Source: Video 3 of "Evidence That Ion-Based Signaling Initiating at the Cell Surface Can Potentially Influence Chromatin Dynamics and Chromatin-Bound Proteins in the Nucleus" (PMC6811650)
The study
The authors label specific chromosome sites and sense pH in root cells of living Arabidopsis thaliana seedlings, to test whether a stimulus at the cell surface (extracellular ATP) affects chromatin in the nucleus.

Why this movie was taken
It belongs to the baseline experiment on untreated seedlings; no ATP is added. Nuclei in the root transition zone carry two homozygous tagged loci on opposite arms of chromosome 5. Green: TetR-mCitrine bound to tetO repeats at locus 5:106. Red: mRuby-LacR bound to lacO repeats at locus 16:112. Both fusion proteins are nuclear-localized; bound repeats appear as bright dots, with two green and two red expected per nucleus. Single panel, 3D confocal data (21 planes per time point), one data set per minute for about 10 min. The printed clock advances to 9 s over the 10 frames, which does not match the stated 1 min interval; it probably counts frames. Scale bar 30 µm.

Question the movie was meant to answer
How do the positions of the tagged sites within living nuclei behave over about 10 min, and do the two loci differ?

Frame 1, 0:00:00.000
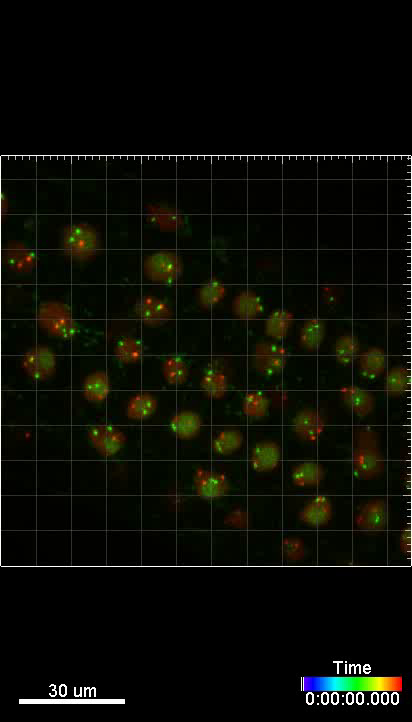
These are living root cells in the Arabidopsis transition zone, where cells leaving the meristem slow their division and prepare to elongate. Each nucleus carries two copies of chromosome 5, with tetO repeats on one arm (5:106) and lacO repeats on the other (16:112). TetR-mCitrine and mRuby-LacR concentrate on their arrays as bright dots, while unbound protein fills the nucleoplasm and outlines nuclei roughly 7-10 µm across. In other work, interphase chromatin jiggles by thermal and ATP-dependent motion but stays confined by the polymer itself and by attachments to the nuclear envelope, nucleolus or chromocentres. With no ATP added, this run asks how far each locus wanders over about 10 min at rest, and whether the two differ.

At the start, the nuclei are rounded and keep their unbound repressor enclosed, so they are probably in interphase, although nothing here labels bulk chromatin. Several resolve two mCitrine and two mRuby dots, so homologous copies are often apart; in other Arabidopsis roots most nuclei also resolve two copies of a tagged locus (PMC2820019). Many dots lie near the nuclear edge, and some of the two loci overlap, though superimposed depths could mimic contact. Nuclei with fewer dots probably have overlapping or unresolved sites. The free mCitrine-to-mRuby balance varies between cells, probably reflecting expression differences. One frame cannot yet reveal mobility.

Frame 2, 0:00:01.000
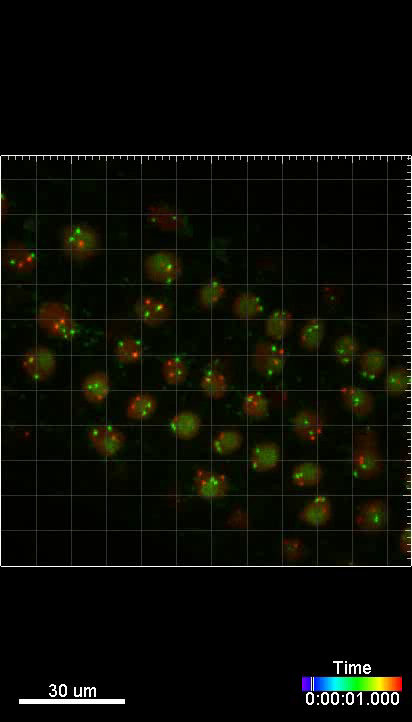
Over this step, probably about one minute, chromatin in these resting nuclei holds its layout: each nucleus keeps its own constellation of TetR-mCitrine and mRuby-LacR dots. Most dots move by no more than a few tenths of a micrometre, in nuclei roughly 7-10 µm across. In a central nucleus with two dots of each kind, all four shift slightly the same way, and across the field the dots share a displacement of about 0.1 µm, so part of that small movement is drift of whole nuclei or of the root, not locus motion. Dots at the nuclear edge remain there, and mCitrine and mRuby signals that overlapped still do.

This fits loci confined by the chromosome polymer and probably by tethers, since freely diffusing particles would have scattered widely within a minute. Faster local jiggling could go unseen between samples. Neither 5:106 nor 16:112 looks clearly more mobile; one step cannot separate them. Small brightness changes in some dots may reflect depth or noise, and need not mean altered repressor binding.

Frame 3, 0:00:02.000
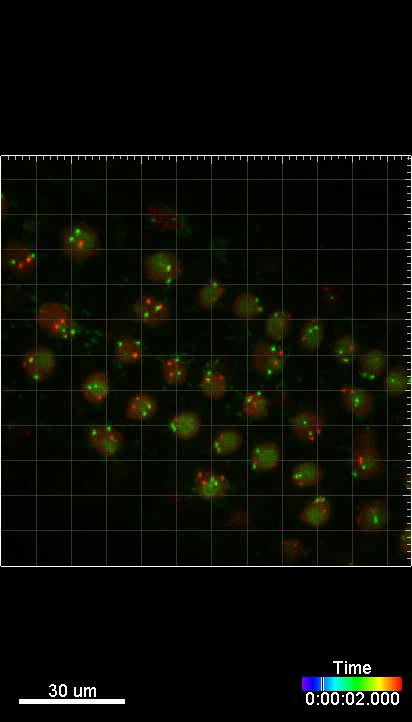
Over a second step of about a minute, the resting chromatin keeps its arrangement. In the well-resolved nuclei, TetR-mCitrine and mRuby-LacR dots shift by roughly 0.2-0.4 µm at most, close to what these images can resolve, and edge dots stay at the edge. Two steps without visible scattering strengthen the case for confinement of both loci, and neither looks consistently more mobile.

Two nuclei hint at local motion: in each, an mCitrine dot and its neighbouring mRuby dot step apart by about 0.3 µm, from 1.5-1.7 to 1.8-2.1 µm, while the spacing to the other dots changes less. The two arrays may have jiggled independently, because whole-nucleus drift would carry both together. A small rotation or noise could look the same, so this is not evidence of a broken contact.

An isolated mRuby dot in a cell at the root's side loses about a third of its signal, and several faint nuclei along the root's margins dim. They probably sit at the limit of the imaged depth, where slight drift would hide them, although bleaching could contribute; loss of LacR binding need not be involved.

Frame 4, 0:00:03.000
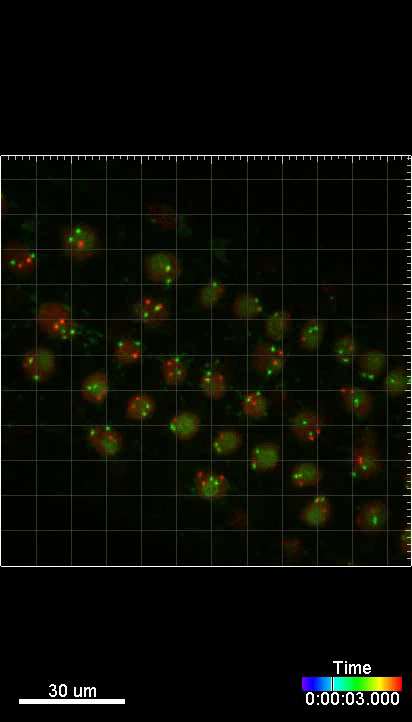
The resting chromatin holds its layout through a third step: nuclei keep their dot patterns, and most shifts stay within about 0.3 µm, near the resolution limit. Displacement is slowly accumulating, but chiefly in the nuclei themselves: the field as a whole has now drifted about 0.3 µm in one direction and carried the arrays along. Within nuclei, the typical change in spacing from the start has crept from about 0.1 to 0.2 µm. The 5:106 and 16:112 arrays therefore probably jiggle within small territories set by chromosome folding and, for edge dots, perhaps envelope attachment, but it is too early to say that their wandering has levelled off.

In one upper nucleus, touching TetR-mCitrine and mRuby-LacR dots become slightly more distinct while its other two dots keep their spacing. In a nucleus near the root's lower side, two neighbouring mCitrine arrays that were about 1.2 µm apart at the start are now about 1.7 µm apart and resolve as separate dots. Local chromatin motion would explain both, but a small rotation or change in focus would look similar. Neither locus appears consistently more mobile.

The faintest nuclei along the root's margins dim further, while brighter nuclei keep their arrays and rounded shape. Fading in brighter nuclei too makes photobleaching plausible alongside depth drift, with no sign of general repressor release.

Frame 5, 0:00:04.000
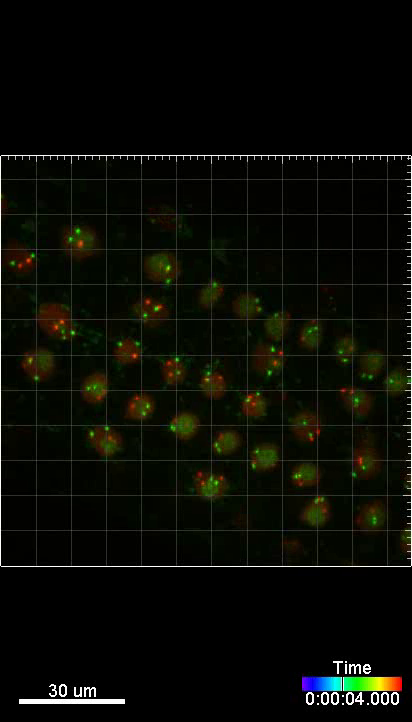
Resting chromatin stays in place for a fourth step. In the well-resolved nuclei, the TetR-mCitrine and mRuby-LacR dots shift by no more than about 0.2-0.3 µm, and triplets and quartets of dots keep their geometry almost exactly. Across about four minutes, then, these sites have not migrated through the nucleus. This is what a chromosome held by its own folding, and perhaps by tethers, should show. Neither 5:106 nor 16:112 stands out as more mobile.

The touching mCitrine-mRuby pair in the upper nucleus, which had become more distinct, is still side by side with nearly the same spacing. The two loci are therefore not drifting steadily apart, so a brief local jiggle or slight rotation explains that change better than loss of a contact.

The faintest nuclei, including one near the lower edge, lose a little more mRuby signal while bright arrays persist, again fitting bleaching or depth drift rather than repressor release.

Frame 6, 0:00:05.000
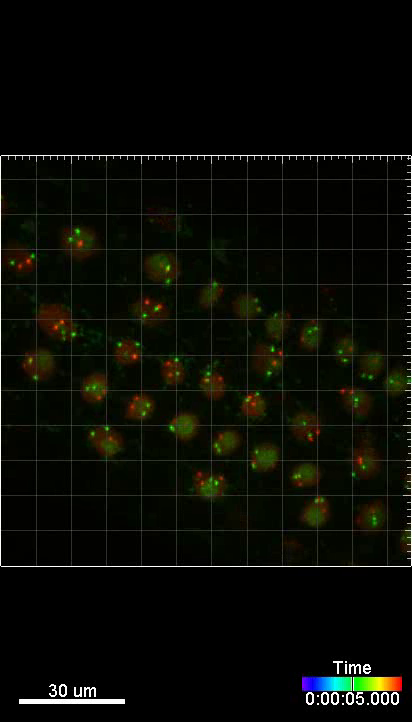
The resting chromatin again stays put, now over about five minutes. Distances between most TetR-mCitrine and mRuby-LacR dots change by no more than about 0.2-0.3 µm, near measurement error, including in two central nuclei where all four arrays are resolved. The touching mCitrine-mRuby pair in the upper nucleus also keeps its spacing for another step, further evidence against the two loci drifting steadily apart.

The clearest exception is the nucleus near the root's lower side. One of its mCitrine arrays has moved about 0.2 µm farther from one mRuby array, to about 4.0 µm compared with 3.3 µm at the start, while lying about 0.35 µm nearer to another than it did then. Drift of the whole nucleus would leave these distances unchanged, so this array has probably moved locally over a few minutes, although slow rotation could contribute. It stays on the same side of the nucleus, so the shift still fits a locus exploring a small territory.

Edge dots remain at the edge, fitting envelope tethering without proving it. Neither 5:106 nor 16:112 stands out as more mobile; any small difference would require 3D tracking corrected for nuclear motion.

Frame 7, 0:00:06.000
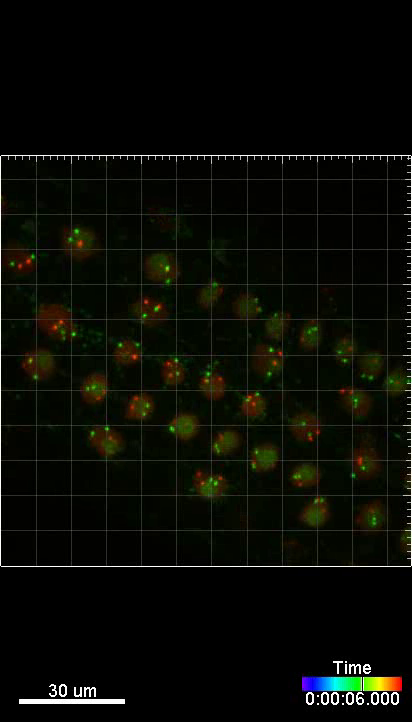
The resting chromatin holds its layout over a sixth step. In the central nuclei with four resolved arrays, TetR-mCitrine and mRuby-LacR dots mostly shift by 0.1-0.3 µm, and edge dots stay at the edge. The touching mCitrine-mRuby pair in the upper nucleus also keeps its spacing. Over about six minutes the 5:106 and 16:112 sites have not visibly left their neighbourhoods, as expected if each explores only a small territory, and neither stands out as more mobile.

Diffuse TetR-mCitrine is also unevenly spread: in several nuclei it is stronger in a rounded zone inside the wider mRuby-filled nucleus. This zone is probably the nucleolus, although no nucleolar marker confirms it. If so, the bright arrays mostly lie outside it, and a large nucleolus would limit the space open to chromatin.

A few mRuby dots dim slightly without moving, fitting bleaching or depth drift better than locus motion.

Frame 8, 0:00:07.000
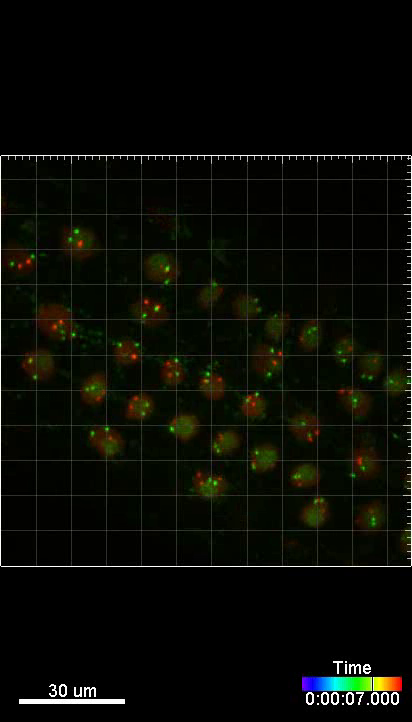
The resting chromatin keeps its arrangement through a seventh step. In the central nuclei with four resolved arrays, TetR-mCitrine and mRuby-LacR dots hold their spacing to within about 0.2 µm, and edge dots stay at the edge. Across the tracked nuclei, the typical change in spacing from the start has stayed near 0.2 µm for the last several minutes even though whole nuclei keep drifting, so confinement remains the simplest reading, with neither 5:106 nor 16:112 standing out.

In the upper nucleus, the touching mCitrine-mRuby pair now overlaps slightly more, from about 1.0 to 0.8 µm apart, while its other two dots hardly move. If real, this partly reverses the earlier separation, as expected for two sites jiggling around fixed average positions, but the change is near the resolution limit. In the nucleus near the root's lower side, the two neighbouring mCitrine dots remain about 1.7 µm apart, farther than the 1.2 µm at the start, with little change in this step. That gap opened mainly in the early minutes, so it is a small, lasting local rearrangement or rotation, not a fresh separation.

A two-lobed mCitrine signal seen earlier at the edge of one central nucleus is now a compact dot. Its two sites may have jiggled closer or aligned along the viewing axis, which does not establish pairing.

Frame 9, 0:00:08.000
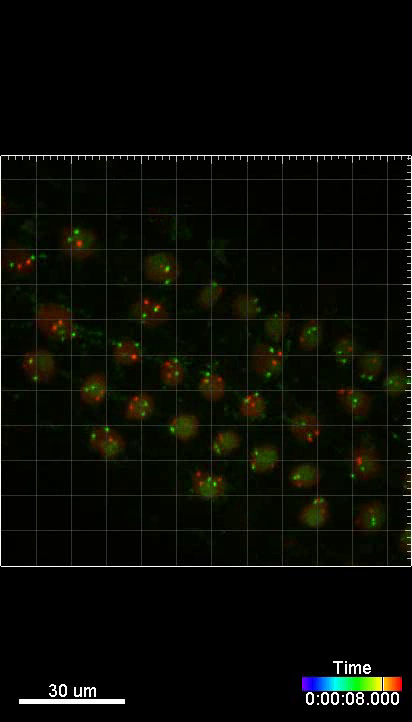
The resting chromatin keeps its layout through an eighth step, and no clear local event stands out. In the upper nucleus, the touching TetR-mCitrine and mRuby-LacR arrays look a little more distinct than one step ago, but their spacing, about 0.8-1.0 µm, has changed by no more than about 0.2 µm, which these images cannot separate from noise. The pair had widened slowly over the first minutes and then held, so it fits two sites fluctuating around stable average positions better than steady drift or a lost contact.

In the central nuclei with four resolved arrays, spacing changes stay within about 0.2-0.3 µm, and edge dots remain at the edge. The mCitrine signal at one nuclear edge that had become compact stays compact. In the large nucleus near the root's side, a weak mCitrine signal blurs without clearly relocating, probably from depth or noise. Neither locus stands out as more mobile.

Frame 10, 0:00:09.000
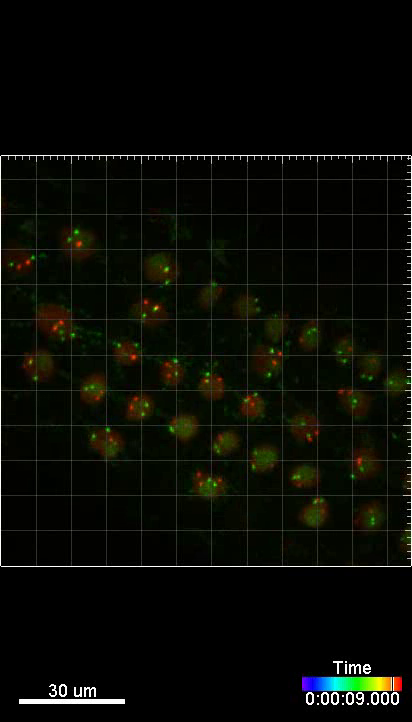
The resting chromatin ends the series with its layout intact. In the upper nucleus, the touching TetR-mCitrine and mRuby-LacR arrays overlap closely again, moving at least 0.2 µm nearer to about 0.5 µm apart, while the other two dots hardly move. They were about this close at the start and about 1 µm apart midway, so 5:106 and 16:112 seem to make slow excursions around stable average positions, although the distances lie near the resolution limit. The mCitrine signal at one nuclear edge that had been compact is elongated again, so its earlier merging was probably jiggle or alignment, not stable pairing.

Elsewhere, dots shift by only about 0.1-0.3 µm, and those at the nuclear edge stay there. The nuclei have by now drifted together by about 0.8 µm, far more than the typical change of about 0.2 µm in spacing between arrays of one nucleus.

Over about nine minutes without added ATP, both loci remain in small neighbourhoods, probably confined by chromosome folding and perhaps tethers. In other Arabidopsis roots, homologous lacO-tagged sites also kept nearly constant distances over an hour (PMC4457028). Neither locus is clearly more mobile; a modest difference would need 3D tracking corrected for nuclear drift and rotation.

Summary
In these root nuclei, probably in interphase, chromosome 5 carries tetO arrays at 5:106 and lacO arrays at 16:112, reported by bound TetR-mCitrine and mRuby-LacR. Across clock 0-9 s (probably about nine minutes), each well-resolved nucleus kept its constellation of arrays. The spacing between arrays of one nucleus ended a median of about 0.2 µm from its starting value, with nine in ten within about 0.5 µm, and this change levelled off after the first three or four minutes. Peripheral arrays stayed peripheral. The nuclei drifted steadily in one shared direction, by about 0.8 µm on average (0.35-1.2 µm), carrying their arrays along, so drift exceeded most local motion.

Local changes were small. One touching mCitrine-mRuby pair widened from about 0.6 to 1 µm by 4-6 s and closed again by 9 s, near the resolution limit. In a nucleus near the root's lower side, one mCitrine array shifted by about 0.5-0.7 µm relative to its neighbours, mostly between 2 and 5 s, and did not return. Such behaviour fits loci jiggling inside small territories, probably confined by chromosome folding and perhaps by tethers. Diffuse signal fell by about a quarter (mRuby) to a third (mCitrine) in a typical nucleus, and faint nuclei at the root's margins nearly vanished, while many arrays remained visible, probably because of bleaching and depth drift. No nucleus entered mitosis or visibly reorganised its chromatin.

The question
The movie answers it partly. It shows clearly that both loci keep nearly constant positions relative to their nuclei: comparing clock 0, 5 and 9 s, the four-dot and three-dot patterns of upper and central nuclei remain recognisable after allowing for whole-nucleus drift. Neither locus crosses a nucleus. This agrees with earlier work in Arabidopsis roots, where homologous lacO sites kept nearly constant 3D distances (PMC4457028).

No difference between 5:106 and 16:112 is resolved. The spacing between two mCitrine dots of one nucleus and between two mRuby dots changed alike, by a median of about 0.08 µm per step, with end-to-end changes of about 0.15 and 0.2 µm. Overlapping sites, projected depth, nuclear rotation and shifts near the resolution limit could still hide a modest difference. One-minute sampling also misses faster motion. Drift-corrected 3D tracks are needed, and this untreated run cannot show any effect of ATP.

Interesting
1. In the nucleus near the lower side of the root, an elongated mCitrine patch at 0 s becomes two clear dots, their spacing growing from about 1.2 to 1.7 µm by 3 s and 1.9 µm by 9 s. Two is the expected number, so these may simply be the two homologous copies moving apart, or a slow nuclear rotation. Some nuclei do seem to show more than two dots of one kind, which could be replicated or endoreduplicated sites, but specks outside the nuclei or overlapping nuclei could mimic extra dots. Confidence is moderate for the separation and low for extra copies. Test with single-nucleus z-stacks, DNA content and an S-phase marker.

2. Diffuse TetR-mCitrine concentrates in a rounded zone inside several nuclei, probably the nucleolus. Arrays mostly lie outside it, so it may limit where they can move. Confidence is moderate. Test with a fibrillarin marker and 3D distances.

3. Nuclei share most of their drift, as expected if the whole root shifts or grows, but individual nuclei depart from the common motion by about 0.2 µm on each axis, with no smooth trend across the tissue. This could reflect separate nuclear transport, rotation or tissue tilt. Confidence is low to moderate. Test with plasma-membrane and nuclear-envelope markers, with and without actin inhibition.

